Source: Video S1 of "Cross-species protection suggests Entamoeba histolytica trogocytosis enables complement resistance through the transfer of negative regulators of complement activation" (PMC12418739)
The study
The authors ask how trophozoites ("amoebae") of the human parasite E. histolytica avoid being lysed by serum complement, and whether earlier contact with other cells matters. They incubate amoebae with human or insect cells, then expose them to serum and measure amoeba death.

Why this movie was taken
Sf9 insect cells were chosen as a partner cell type in which the complement pathway is not conserved, and the movie records how amoebae behave with them. HM-1:IMSS amoebae are labelled with CMFDA (shown cyan/blue) and Sf9 cells with CellTracker red CMTPX (shown orange); both are whole-cell dyes. No serum is mentioned for the imaging. Cells were imaged live at 35°C on a Zeiss LSM 980 with Airyscan2 (63x objective), as rapid z stacks shown as a top-down 3D projection (Imaris blend rendering). Single panel. The printed clock runs from 0 to about 2 min 41 s. Scale bar 10 µm. A white arrowhead used in the related figure may or may not appear here.

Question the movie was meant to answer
What does an amoeba do when it meets Sf9 cells, and what happens to the labelled material of each cell?

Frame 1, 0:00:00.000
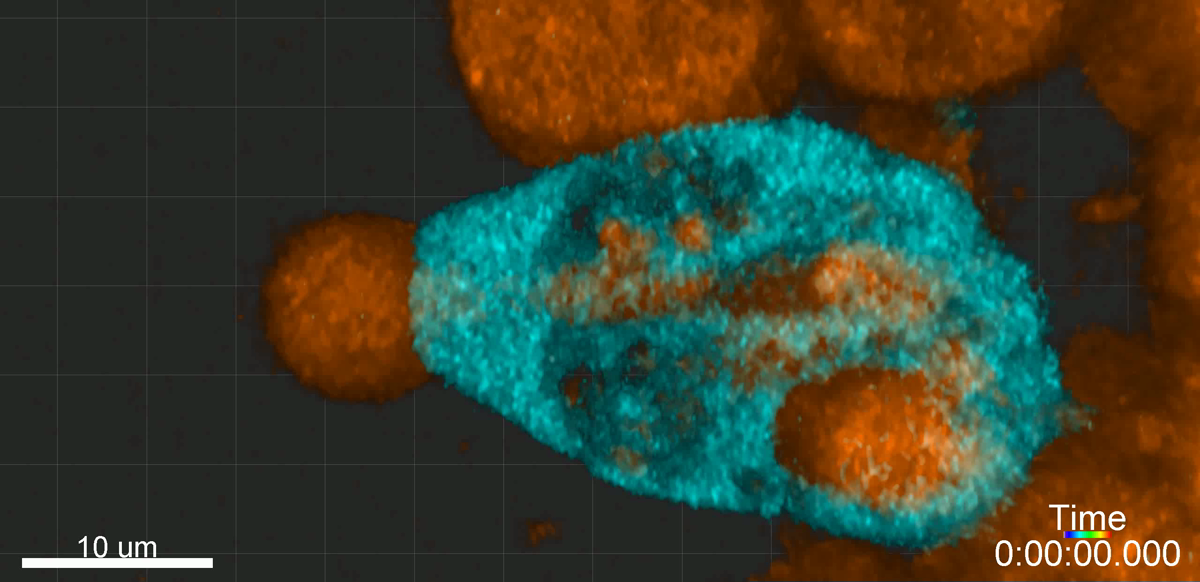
*Entamoeba histolytica* feeds by grasping other cells, largely through its surface Gal/GalNAc lectin, and using actin-driven protrusions either to swallow them whole (phagocytosis) or to bite off pieces (trogocytosis). Earlier work showed that amoebae that nibble human cells display acquired host membrane proteins, including complement regulators, and better resist serum lysis [PMC6495370; PMC8941920]. Sf9 cells test whether a partner without a conserved complement pathway is still eaten. CMFDA marks the amoeba and CMTPX the Sf9 cells, so CMTPX inside the amoeba reports ingested material, though not whether Sf9 membrane proteins reach its surface.

This amoeba, roughly 34 µm long, has apparently already fed: its CMFDA-labelled body contains several CMTPX-positive inclusions, from small fragments to a rounded body nearly 10 µm across, probably in phagosomes. That size suggests a small whole cell or a large piece, while the fragments fit bites or partly digested prey. Some overlap could come from Sf9 material above or below the amoeba in this projection.

At its narrow end the amoeba also holds a rounded Sf9 cell, smaller than its neighbours. Faint CMTPX just inside the contact marks the start of a prey tube that runs beneath the labelled cytoplasm and emerges deeper inside as a straight strand. In other amoebae such narrow trogocytic tunnels join a partly eaten live cell to the forming endosome [PMC5524646; PMC8616307], so a bite is probably under way and first contact came earlier. Swallowing of the whole cell through a tight cup is still possible.

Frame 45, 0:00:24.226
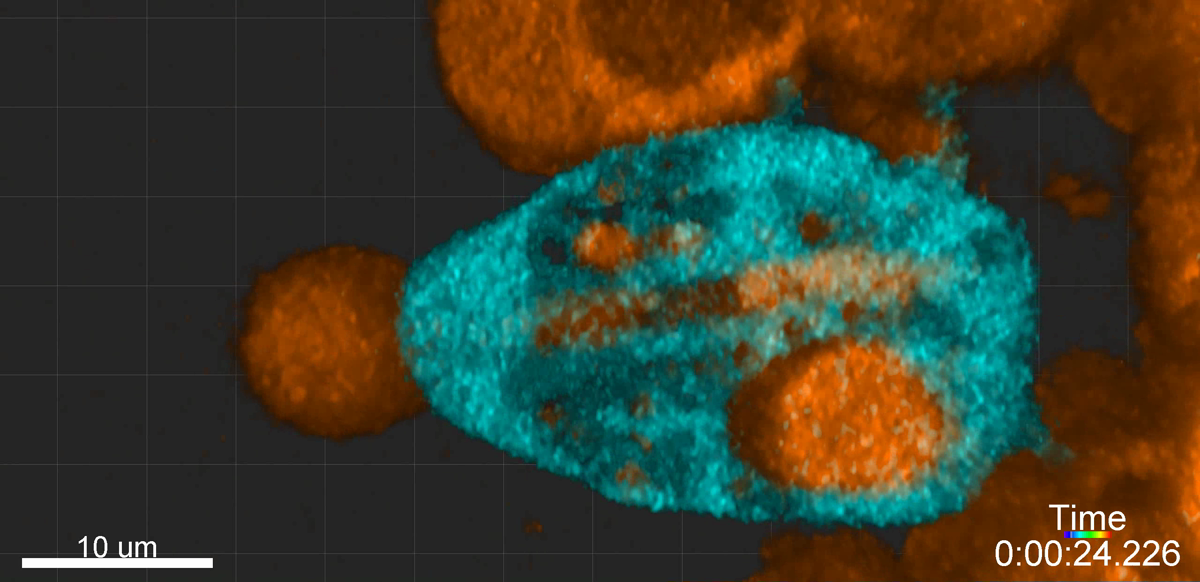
The amoeba keeps hold of the Sf9 cell at its narrow end while carrying ingested material through its moving cytoplasm. Its far end draws in by about 1.5 µm and its tip rounds, yet the held cell stays roughly 10 µm across, so no measurable loss of that cell is seen.

The CMTPX-positive strand inside the amoeba is straight, about 20 µm long and aligned with the held cell, as expected of prey drawn in as a narrow tube, probably by actomyosin force. Its faint stretch behind the contact fades because CMFDA-labelled cytoplasm of the neck covers it in this view, so the fading is not evidence that the tube moved inward or pinched off. The large inclusion shifts about 2 µm toward the narrow end, and a nearby patch rounds into a 3 µm body, probably within a phagosome.

A neighbouring Sf9 cell appears to open into a hollow, suggesting the imaged depth shifted, so fading and newly exposed CMTPX are weak evidence alone.

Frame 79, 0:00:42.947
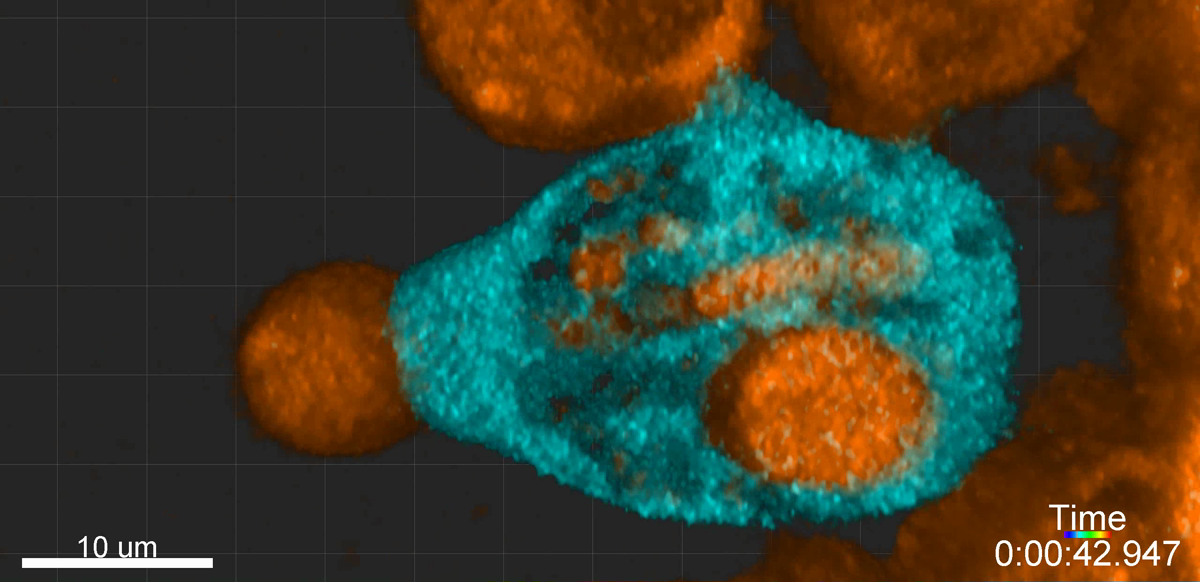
The amoeba is reshaping itself around its grip while its prey tube narrows. The stretch of strand nearer the held Sf9 cell turns patchy, and inclusion-free cytoplasm seems to separate it from the cell, but this is CMFDA-labelled cytoplasm lying over a tube that remains joined to the cell and thins only from nearly 3 to a little over 2 µm. The strand's inner part becomes a blunt-ended body about 12 µm long. Squeezing of the tube by the cortex, stretching as the amoeba changes shape, or tilting could each contribute.

The body's blunt end and the large inclusion move about 1–2 µm toward the held cell as the opposite end of the amoeba draws in slightly, consistent with cortical contraction driving cytoplasm forward. The narrow end flattens and broadens against that cell, probably by actin remodelling, but the cell stays about 10 µm across, so the bite has neither been cut off nor turned into visible engulfment.

Along its flank, a wispy projection fills into a broad cone touching another Sf9 cell, a second adhesion or exploratory protrusion, while a neighbouring wisp shrinks.

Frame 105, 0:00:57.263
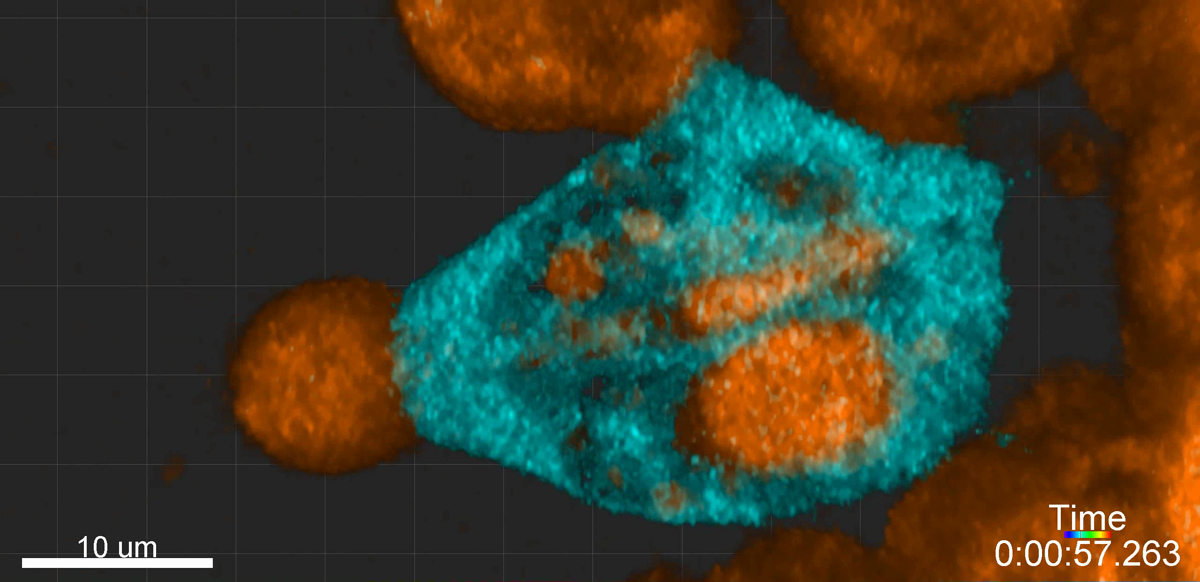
The amoeba is still gripping its prey rather than swallowing it, while contraction and flow rearrange its interior. In the second half of the interval, the held Sf9 cell swings sideways by nearly 1 µm with the narrow end, so adhesion and the prey tube are firm enough to carry it. The prey stays about 10 µm across with no further bite or cup visible.

The large inclusion glides about 2 µm further toward the prey, more than the far margin draws in, so cytoplasmic flow probably moves it. The elongated body tilts alongside it, suggesting shared flow or slight whole-cell rotation. Its diffuse far end narrows, but its length barely changes. The patchy CMTPX between it and the held cell keeps its line, as expected of an intact tube partly covered by CMFDA-labelled cytoplasm.

The flank cone broadens against the second Sf9 cell, which shifts about 1 µm; pushing or drift could explain this. The far margin flattens and gains a corner, probably as actin-driven protrusion and cortical contraction act at different sites.

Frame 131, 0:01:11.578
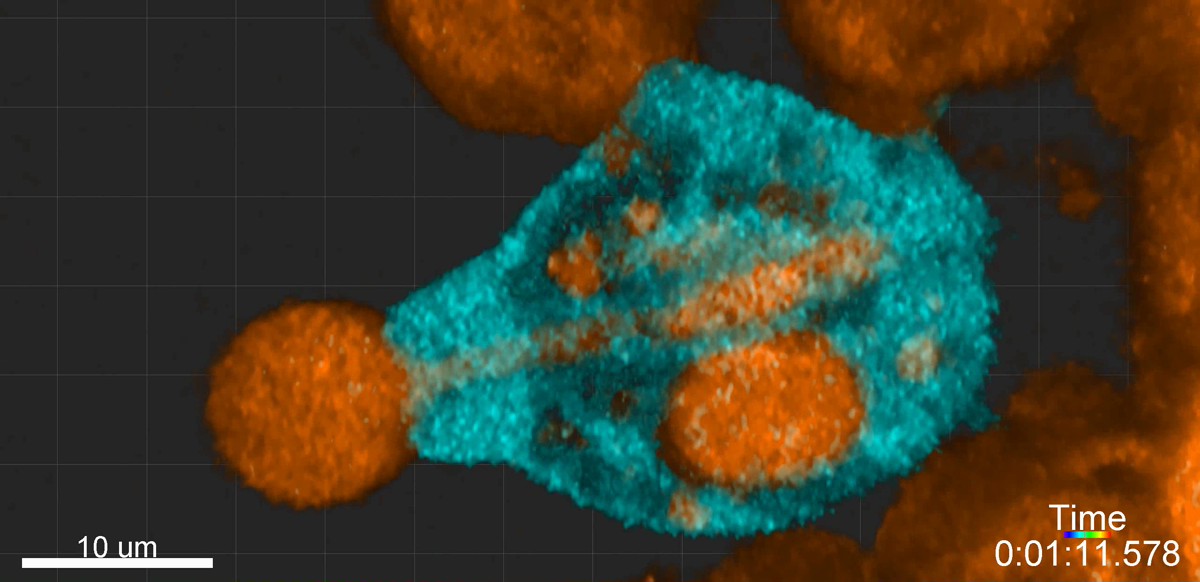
The amoeba's prey tube comes into clear view in its narrow end, running from the gripped Sf9 cell into the interior. Faint CMTPX first strengthens just inside the contact, then shows further inward while the covered stretch beyond it fills. By about 1:09 a strand about 2 µm wide in the neck connects the prey to the elongated body, some 26 µm in all. This exposes a connection that already existed rather than new inflow: the overlying CMFDA-labelled cytoplasm probably thins or rolls aside as the neck narrows.

In other work, a bite of a live cell stays joined to it by such a narrow trogocytic tunnel until the endosome closes [PMC5524646; PMC8616307]. The held cell does not shrink and even looks slightly larger, from about 10.4 to 10.9 µm, while its CMTPX brightens. Rising in the imaged depth would do this, so active transfer is unproven.

The prey and the large inclusion both shift 1–2 µm in a similar direction, consistent with whole-cell rotation or shared flow. The amoeba's neck becomes more distinct while its pointed far corner retracts and rounds, probably through cortical contraction.

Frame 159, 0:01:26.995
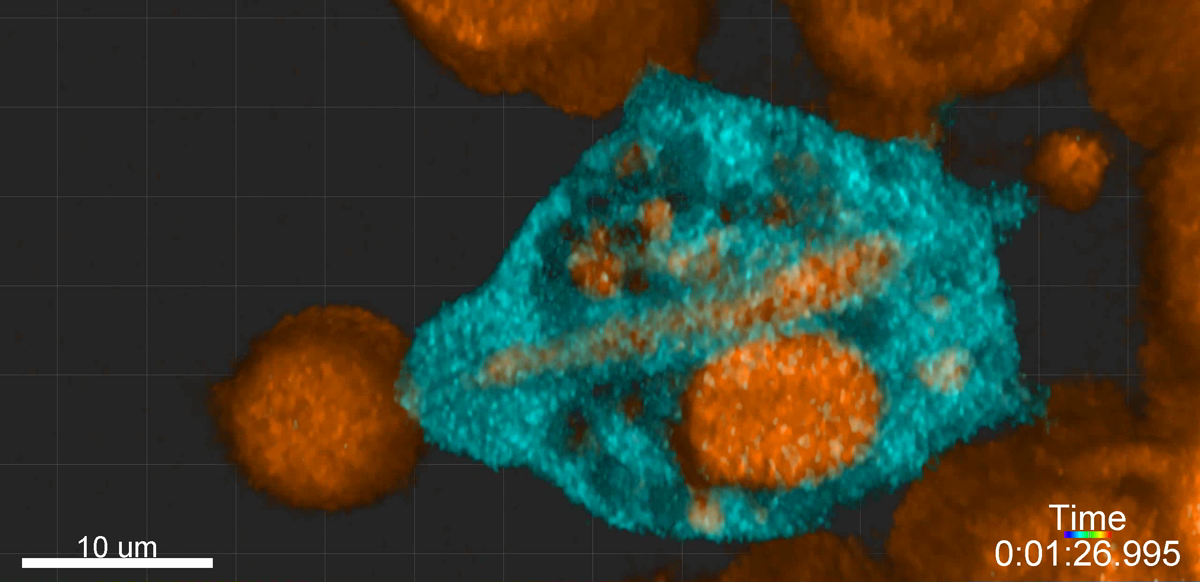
The amoeba has probably just pinched off its prey tube, completing a bite (trogocytosis). At first the CMTPX-positive strand still crosses the neck. Beside the held Sf9 cell it then narrows to less than 1 µm by about 1:18 and to a bare thread by 1:20, and it parts at about 1:21. CMFDA-labelled cytoplasm covers the thinning stretch from about 1:17, so the gap looks 3–4 µm wide, but the cut ends lie only about 2 µm apart. Such a fast, local pinch would fit actin constriction and membrane scission closing the tube behind a new endosome. The freed strand, about 23 µm long, draws in its pointed end by 1–2 µm and keeps a blunt inner end.

The prey's edge changes shading as the gap opens, so a depth shift could contribute, although a tube narrowing steadily at one place is hard to explain that way. A trace of CMTPX remains at the contact.

The prey stays about 10–11 µm across and later shifts almost 1 µm along with the neck, suggesting adhesion persists. Meanwhile the far margin sends out a small protrusion and sharpens its corners, probably by actin assembly.

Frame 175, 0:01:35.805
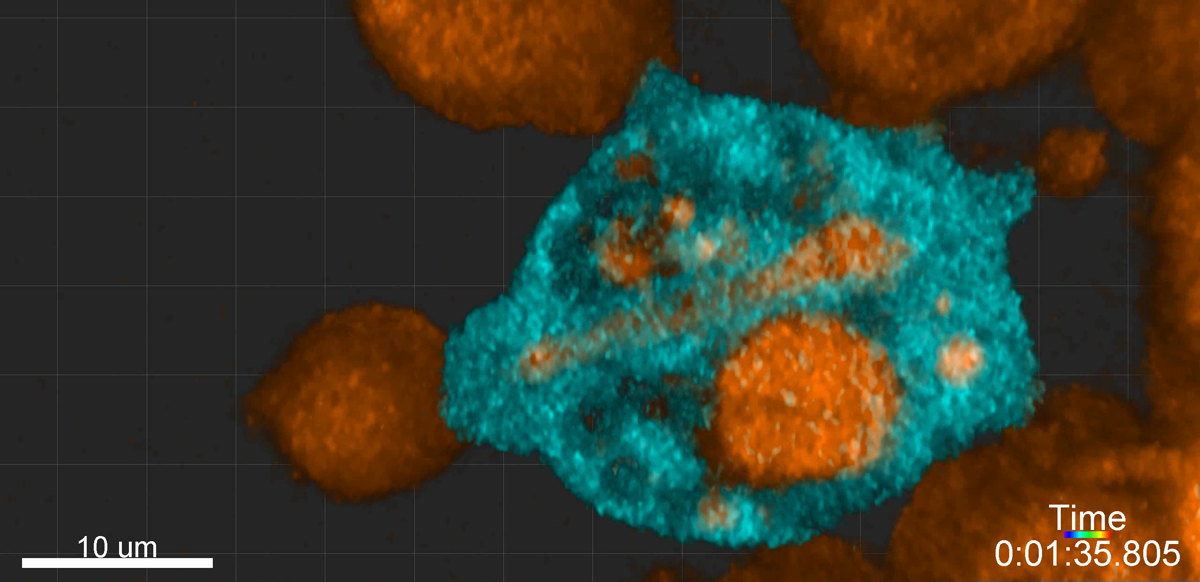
The amoeba now pulls back from the bite site without letting go, towing the Sf9 cell behind it. The neck tip draws inward by roughly 2 µm, mostly from about 1:29, and the prey follows, while a neighbouring Sf9 cell moves the other way, so this is not stage drift. Retraction this steady fits actomyosin shortening the neck, with lectin adhesion probably carrying the pull to the prey. The prey's outer side tapers to a point, perhaps from drag or a remaining attachment.

The strand travels inward with the neck, its cut end staying about 2 µm from the prey; CMFDA-labelled cytoplasm covers the tip and makes the gap look wider. Because it does not reconnect, scission becomes more likely. The trace of CMTPX at the contact disappears at the end as the neck flattens into a blunt face, by loss or rotation out of view.

The large inclusion rounds slightly and moves over 1 µm away from the prey, reversing its earlier flow. The far margin advances up to 1 µm and one projection there broadens, so the amoeba may be shifting its leading edge to that side. The prey remains about 10 µm across, with no new bite visible.

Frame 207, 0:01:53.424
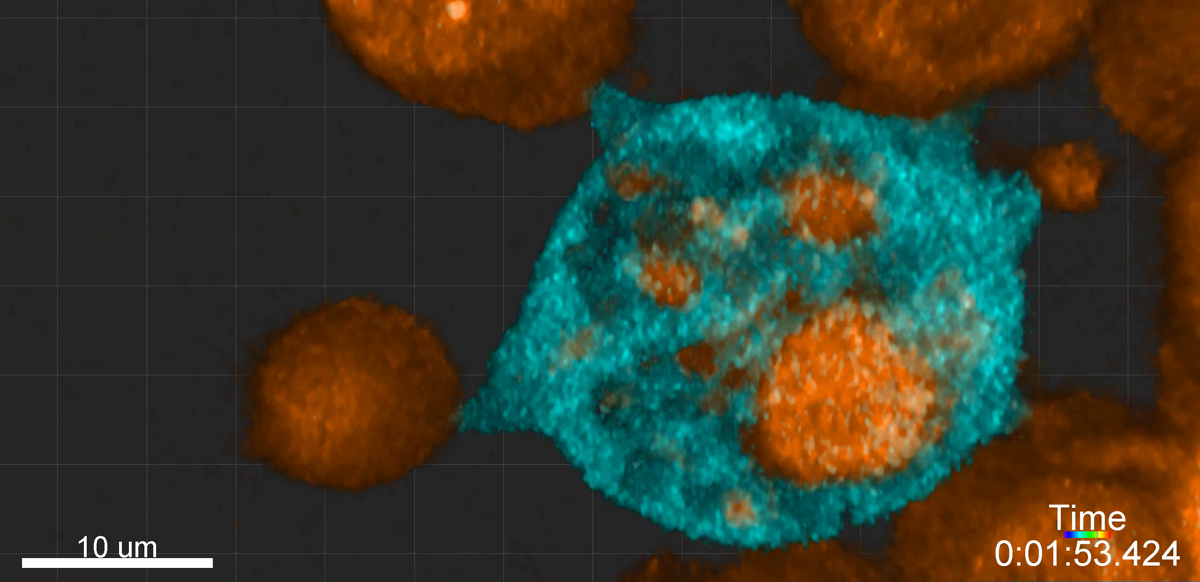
The amoeba seems to be packaging its bitten-off strand into separate compartments while its grip on the source cell weakens. The strand's middle thins first. By about 1:47 its blunt end has become a rounded body 4–5 µm across, while the end that was cut remains as a slender piece about 4 µm long, mostly hidden beneath CMFDA-labelled cytoplasm so that only a small patch shows. This would fit a long endosome dividing and rounding up under membrane tension, but rotation of the middle stretch out of the imaged depth remains possible.

The neck's blunt face, about 6 µm wide, narrows to a thin tip, probably by cortical contraction and loss of adhesion. The prey drifts about 1 µm outward and its tapered side rounds off, so towing has paused. It remains 10–11 µm across.

At the far margin, a projection reaches a small CMTPX-positive body outside the amoeba at about 1:44, then shortens and broadens without visible uptake. Inside, the large inclusion moves about 2 µm further toward that side. A 2–3 µm inclusion in its path flattens against it and fades into a haze, through pressing between the large inclusion and the margin, digestion or sinking out of view.

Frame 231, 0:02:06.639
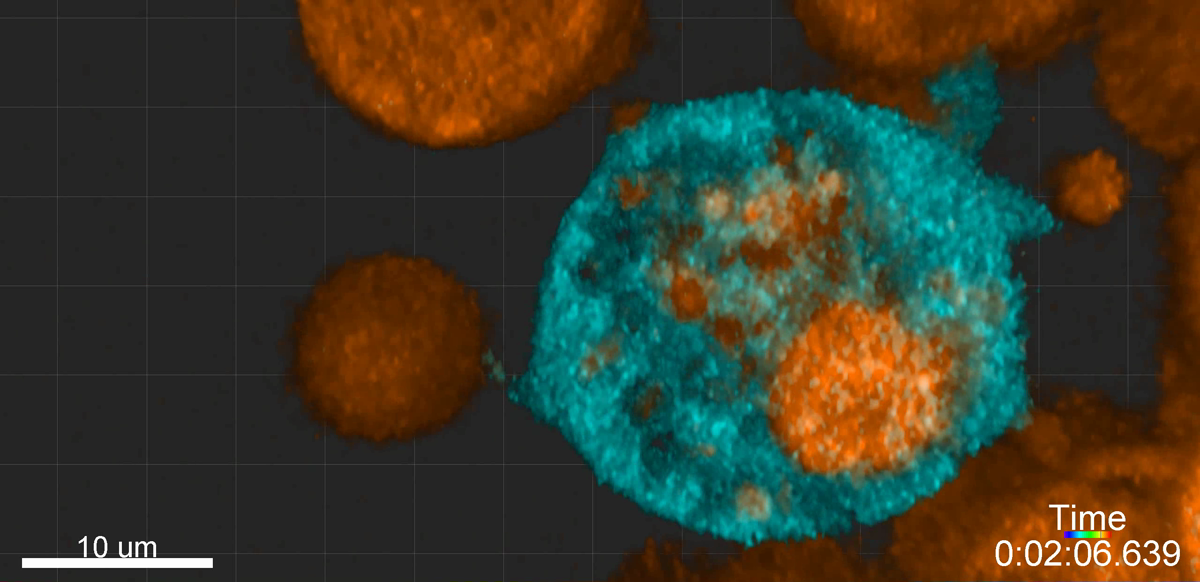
The amoeba is drawing in its former gripping end and rounding up on that side, while a thin strand still appears to link it to the Sf9 cell. From about 1:57 the neck tip shortens by about 2 µm, probably through cortical contraction. By 2:02 only a faint, CMFDA-bearing wisp, probably a membrane tether or retraction fibre, spans the 1–2 µm gap. The prey moves about 3 µm, partly inward and partly sideways along the amoeba, so it may again be towed, although drift could help. It rounds to about 10 µm, with no new bite visible.

The flank cone also withdraws from the second Sf9 cell. A CMTPX-positive fragment 1–2 µm across shows in it and remains at the margin; fragments already lay there, so it is more likely older material or debris than a fresh nibble.

On the opposite side, two projections lengthen, one to about 4 µm, suggesting that protrusion is shifting there. Inside, the rounded body from the strand disperses into irregular patches, through fragmentation, mixing or rotation, so it may not be a stable compartment.

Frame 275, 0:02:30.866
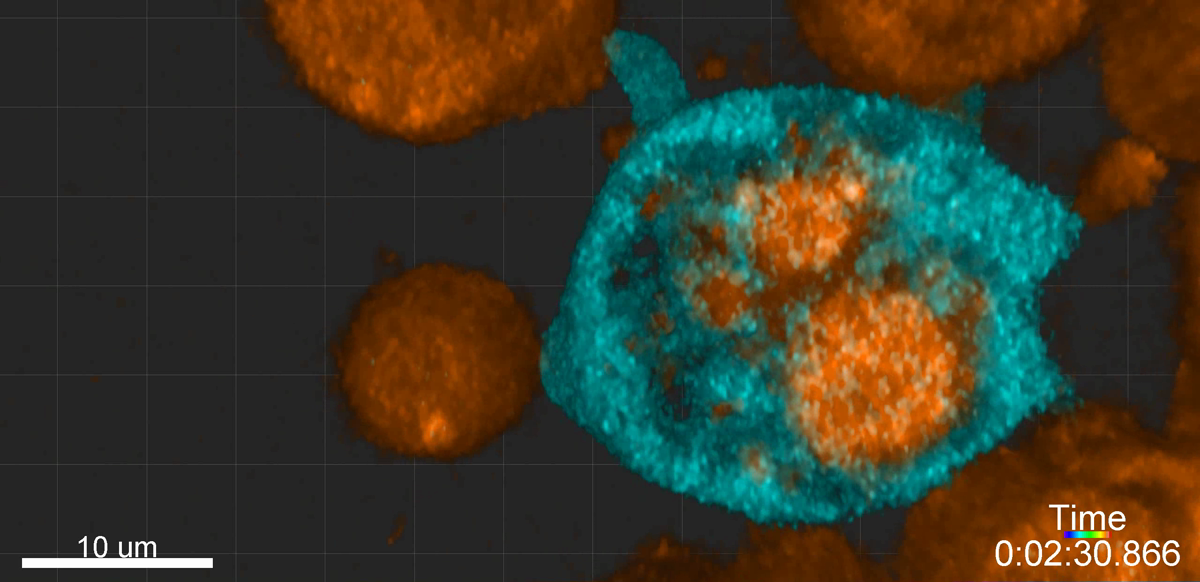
The amoeba regains contact with the Sf9 cell it seemed to be losing. The thin tether shortens until the gap closes at about 2:15, and by 2:19 a blunt cytoplasmic face presses on the prey. The prey has moved nearly 3 µm inward while the amoeba's near margin does not advance, which could be actomyosin reeling in an adhesive tether. However, the second Sf9 cell shifts about 3 µm in the same direction between about 2:07 and 2:16, so flow may have carried the prey back. After that the second cell slides away again while the prey stays put, which better supports a holding adhesion. The prey remains about 10 µm across, with no new CMTPX entering at the contact.

From about 2:19, near the marginal fragment, the amoeba extends an inclusion-free lobe about 5 µm long to the second Sf9 cell, through actin assembly or pressure-driven blebbing. Opposite the held prey, one projection shrinks as another retracts, regrows and broadens against the small CMTPX-positive body outside. That body shifts and tapers toward it, suggesting contact or pulling, but no uptake is visible.

Inside, the scattered patches reappear as a 5–6 µm rounded body. Phagosomes could be fusing, but rotation into view is at least as likely, so the dispersal was probably partly a depth effect.

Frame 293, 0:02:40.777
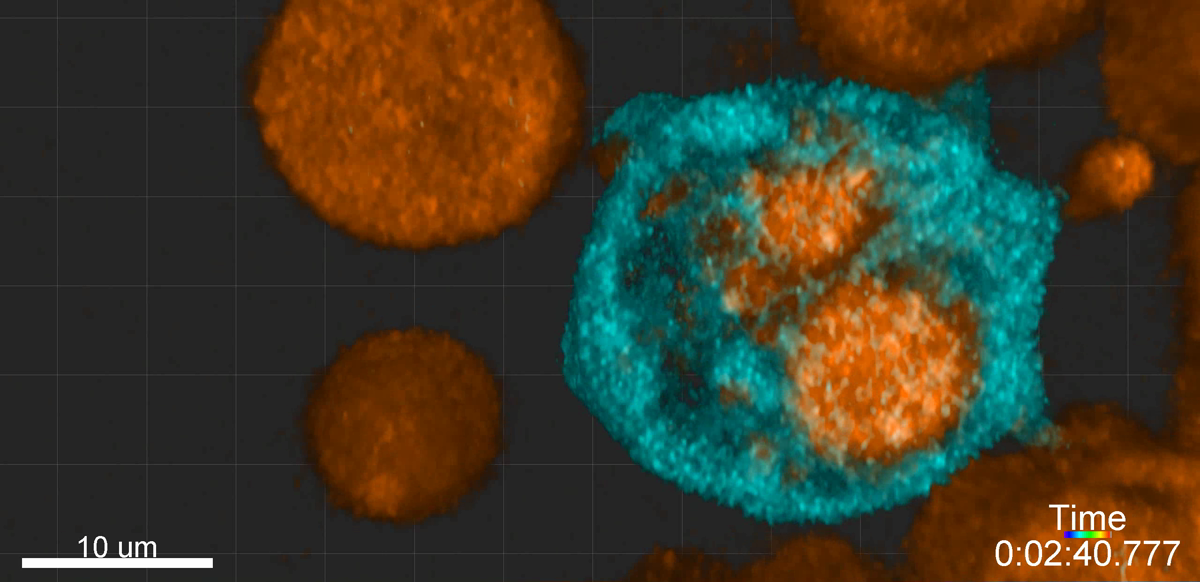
The amoeba loses its grip on the Sf9 cell while keeping what it has eaten. From about 2:34 a gap opens, reaching over 3 µm with no visible tether. The amoeba's near margin draws in about 1 µm, while the Sf9 cell moves nearly 4 µm away, still round and about 10 µm across. The "recapture" was therefore brief, perhaps because lectin adhesion failed.

The second Sf9 cell slides 5–6 µm in roughly the same direction, so fluid flow probably carries both. Drift may likewise explain some of the earlier reeling-in. The lobe first tilts with this cell, then shortens to a low bump as the cell's drawn-out side rounds up, consistent with contact ending.

On the opposite side, the projections flatten, yet the small CMTPX-positive body, now rounder, keeps a tapered stalk toward the amoeba, perhaps a remaining attachment.

Inside, the two largest inclusions persist while the smaller one becomes irregular. Prey material is thus retained within a rounder amoeba about 26 µm across, but this cannot show surface protein transfer or complement protection.

